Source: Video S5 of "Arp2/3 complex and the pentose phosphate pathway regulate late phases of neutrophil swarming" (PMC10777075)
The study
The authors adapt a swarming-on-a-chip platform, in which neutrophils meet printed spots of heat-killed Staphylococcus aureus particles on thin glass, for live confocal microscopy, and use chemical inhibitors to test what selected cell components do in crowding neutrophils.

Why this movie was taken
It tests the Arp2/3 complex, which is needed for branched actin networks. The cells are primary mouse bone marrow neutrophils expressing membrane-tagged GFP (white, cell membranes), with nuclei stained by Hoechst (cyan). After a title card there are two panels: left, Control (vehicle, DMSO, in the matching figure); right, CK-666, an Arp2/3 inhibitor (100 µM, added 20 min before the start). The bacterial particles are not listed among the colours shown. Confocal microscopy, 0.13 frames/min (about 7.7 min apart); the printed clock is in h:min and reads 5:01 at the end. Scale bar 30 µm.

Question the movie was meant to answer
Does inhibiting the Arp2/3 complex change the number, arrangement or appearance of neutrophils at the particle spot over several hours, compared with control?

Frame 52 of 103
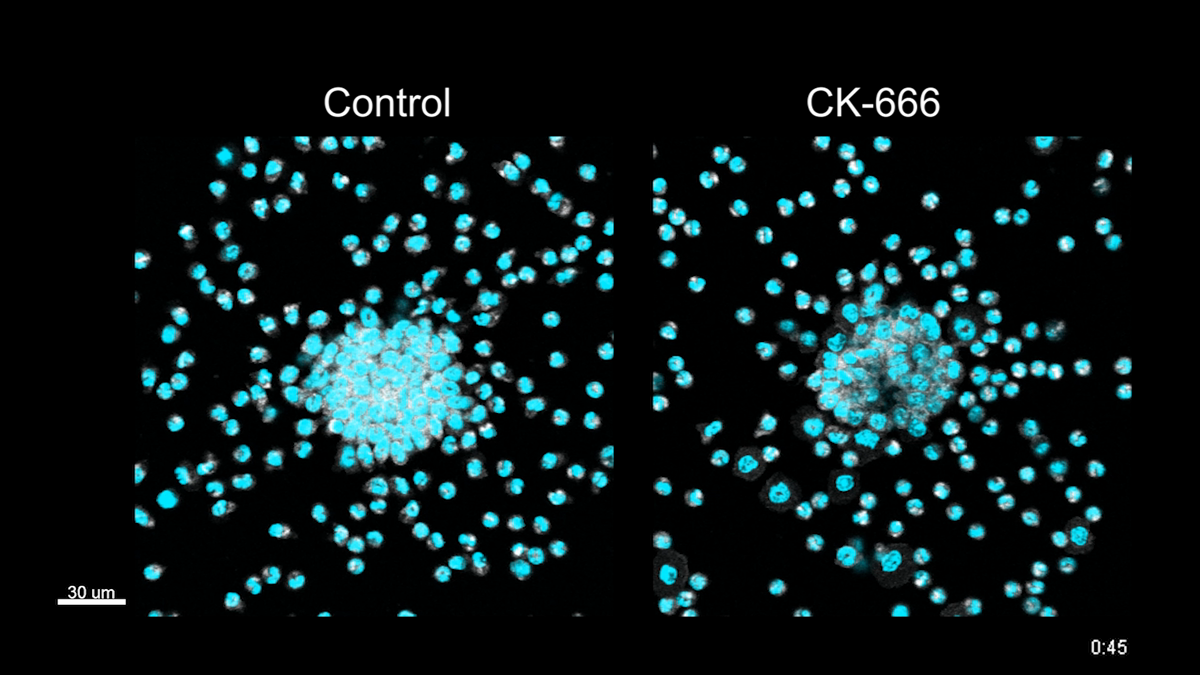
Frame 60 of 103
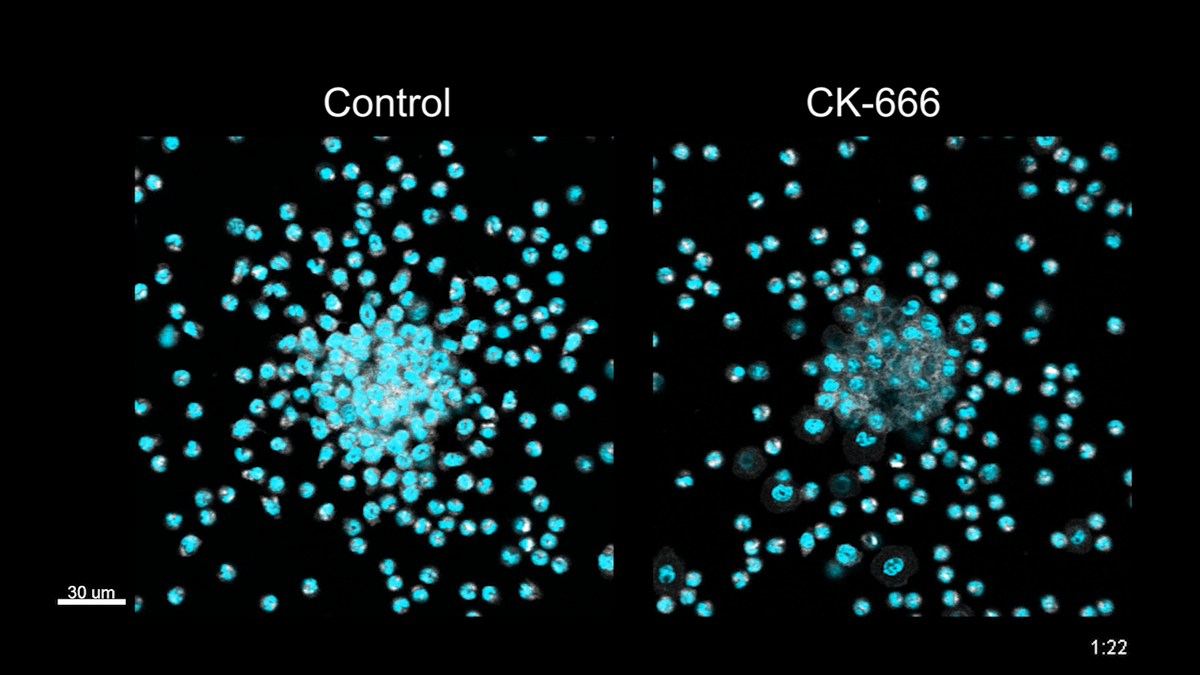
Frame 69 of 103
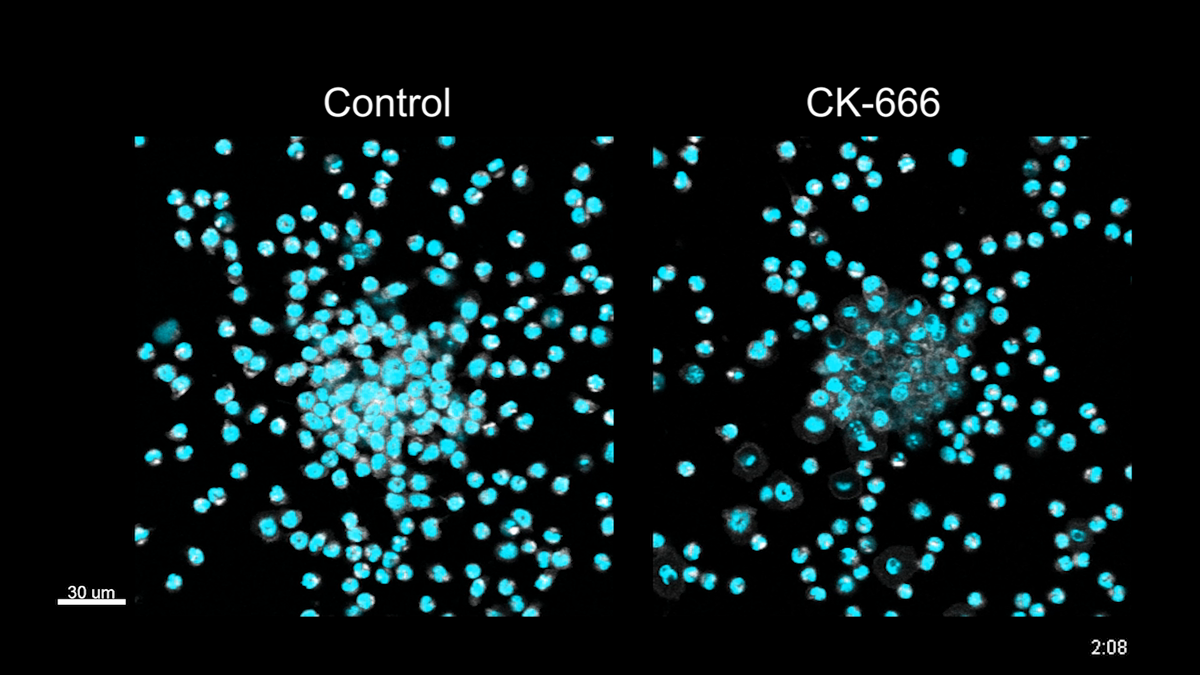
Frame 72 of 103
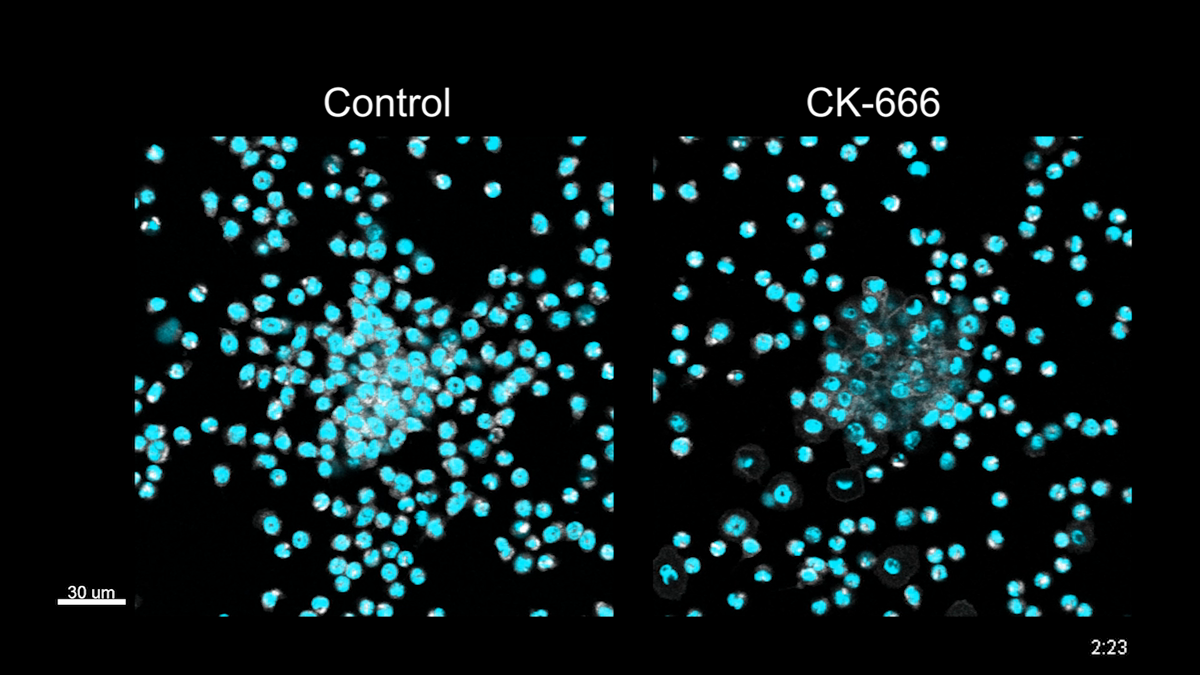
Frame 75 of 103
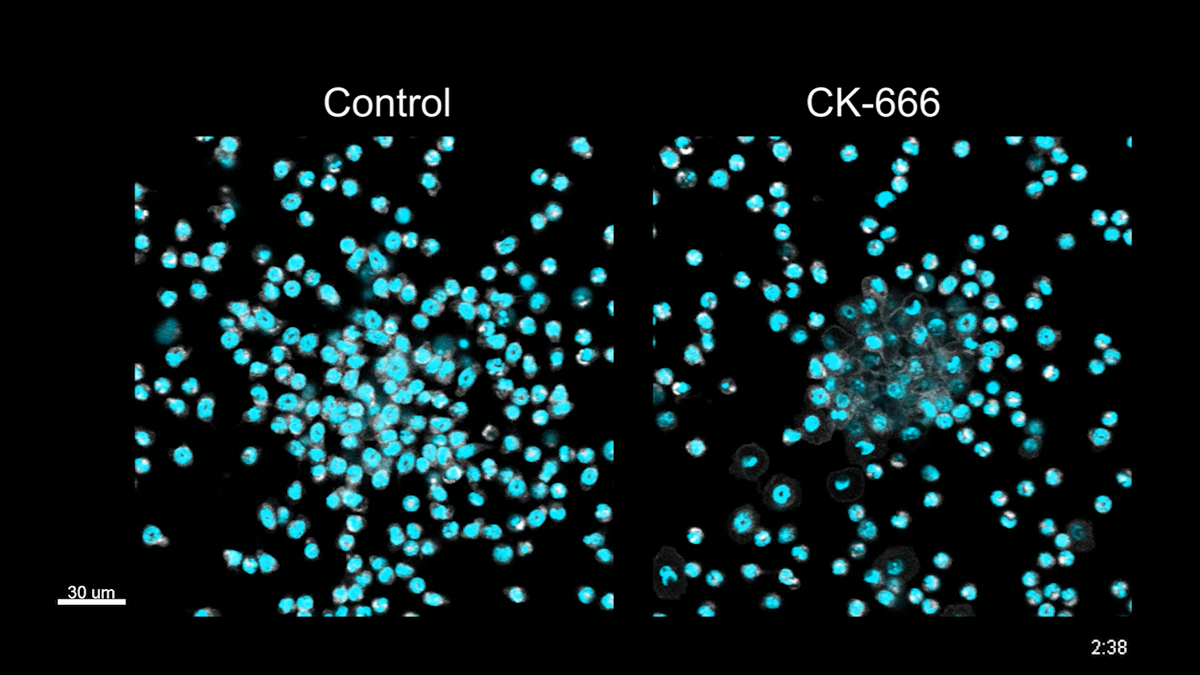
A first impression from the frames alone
Isolated treated cells turn from spread cells with large nuclei into thin-walled balloons with small displaced nuclei. Seen: several cells away from the swarm are broad with large nuclei by 0:22; over the next hours they become faint rim outlines around small, sometimes crescent-shaped nuclei, staying nearly in place. Control shows no comparable population. Because these cells are isolated, crowding is not required. Known: NETosis normally involves nuclear swelling and chromatin loosening, opposite to the shrinkage here. Inference: a slow, swelling-type or vacuolating death, a giant blister or vacuole displacing the nucleus, or a contaminating adherent monocyte subset that is selectively drug-sensitive.

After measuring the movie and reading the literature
Two spread cells outside the swarm become shells
In one field treated with a drug that blocks branched actin, 2 of 11 unusually flat cells outside or at the edge of the immune-cell swarm became clear, round, thin-walled shells with a compact nucleus pushed to one side, which resembles swelling-type cell death, although these cells were not tested with a death dye or shown to react to the drug's target.

No death dye, z-stack, lineage marker or inactive-compound movie exists for these cells, and the nearest published comparison, CK-666 against CK-689 outside clusters, is non-significant. Cause and mechanism are therefore untested.

What is seen is narrower than the first report. In one CK-666 field, 11 broad, dim-membraned cells lie around or against the swarm. At least three (F, G, H) are already spread at 0:00 and most of the rest by 0:22. The control field has essentially none by eye, although an imperfect detector ties at the last frame because it picks up small debris-like nuclei in the control.

Two of 11, A and B, become complete shells. Their nuclei fall from 112 and 82 µm² to roughly 40 µm² and their membrane rim becomes about three times brighter than the interior. Four more (E-H) show compacted or notched nuclei and, in three, late rims; one (D) only shrinks its nucleus; three (C, I, K) keep open nuclei; one (J) is cut off. The shrunken nuclei are no smaller than those of ordinary neighbours, survivor C also loses measured nuclear area, and A's outline ends smaller than its spread footprint. 'Small nuclei' and 'balloon' are thus relative terms.

For A and B the change is stepwise. Between 1:07 and 1:37 the nuclei fade to haze, then return compact. Other cells dip mildly at the same time, so focus contributes. About two hours later each cell rounds within one frame interval, A by 3:23 and B by 3:46, with the nucleus against the edge.

The best inference is swelling-type death (about 0.6). It rests on look-alikes: Sytox-positive, off-centre nuclei in dim rims around the CK-666 cluster in Fig. 4A. Pyroptotic macrophages and ageing mouse bone marrow neutrophils are known to die swollen. Residual monocytes or immature cells, and over-spread neutrophils, are equally plausible identities.

The source paper restricts its excess death to clusters, yet Fig. 4D shows A and B as shells without comment. In Fig. 4B all five outside CK-666 values exceed vehicle, 1.5 to 2.4-fold by my reading, but CK-689 is not distinguishable, and the glass-slide control is non-significant. What is left as new is the time course of two cells. Four other movies cannot test it. The decisive experiment is Sytox with lineage markers in DMSO, CK-689 and CK-666 wells, scoring spread cells separately with frequent z-stacks.

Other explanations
1) Identity, residual monocytes or immature myeloid cells: about 0.45. For: few cells, large often ring-shaped nuclei, dim spread membrane; isolation by negative selection. Against: almost none in the control field; no lineage marker.
2) Identity, over-spread neutrophils, by CK-666 or unseen particles: about 0.45. For: several appear spread between 0:00 and 0:07; a broad CK-666 cell in Fig. S3A. Against: most neighbours stay compact. Rivals 1 and 2 are both compatible with lytic death.
3) Living cells with a giant vacuole or blister: about 0.2. For: irregular edge and threads in A until 3:15; no dye. Against: lasting round immobile shell; Sytox-positive look-alikes.
4) Focus or z-shift explaining the whole sequence: about 0.1. For: blurred nuclei at 1:07-1:37 and a shared dip, including in C. Against: C recovers an open nucleus; the A and B rims persist to 5:01.
5) NETosis: about 0.05. Endpoint is compact, not dispersed chromatin.
6) Field, well or illumination difference, not the inhibitor: about 0.25 (a cause, not a fate). One field per condition; CK-689 not distinguishable outside clusters in Fig. 4B.

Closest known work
NEAREST, OPENED: PMC10777075 (source): CK-666 increases Sytox-positive death in swarms and displays such cells outside them. Left as new: only the time course of 2 isolated spread cells, with nuclear compaction about 2 h before abrupt rounding, and mixed fates among 11.
PMC6294780 (passages opened): pyroptotic macrophages swell and nuclear rounding and condensation coincide with membrane rupture. Same: swelling-type death, condensed round nucleus. Differs: macrophages and inflammasome triggers; here compaction comes well before rounding.
PMC10776763 (passages opened): some ageing mouse bone marrow neutrophils become swollen and propidium iodide-positive, dependent on gasdermin E. Same: swollen dead cells in cultured bone marrow neutrophils. Differs: no CK-666, no spread precursor, peak at 12 h.
PMC9364709 (search opening only): Cdc42-WASP-Arp2/3 pathway and apoptosis in an HL-60 line. Differs: apoptosis.
PMC5833577 (search opening only): neutrophil necroptosis after adhesion-receptor ligation or S. aureus uptake; a candidate, untested here.

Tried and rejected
Shape detector: fired on groups of normal cells in control. Automated outlines for B, C and F: merged with neighbours in many frames, so only A's clean frames are used. Component tracking: sometimes fused touching nuclei, notably H. Final Hoechst brightness: display-saturated, not used. 'Balloons grow': rejected, A ends smaller than its spread footprint. Gradual change: replaced by steps for A and B. 'All isolated cells balloon': rejected, 2 of 11. 'Crowding is not required': not established; D and E touch the swarm and prior particle contact is unseen. Drug-specific death in isolated cells: not supported by CK-689 comparison.

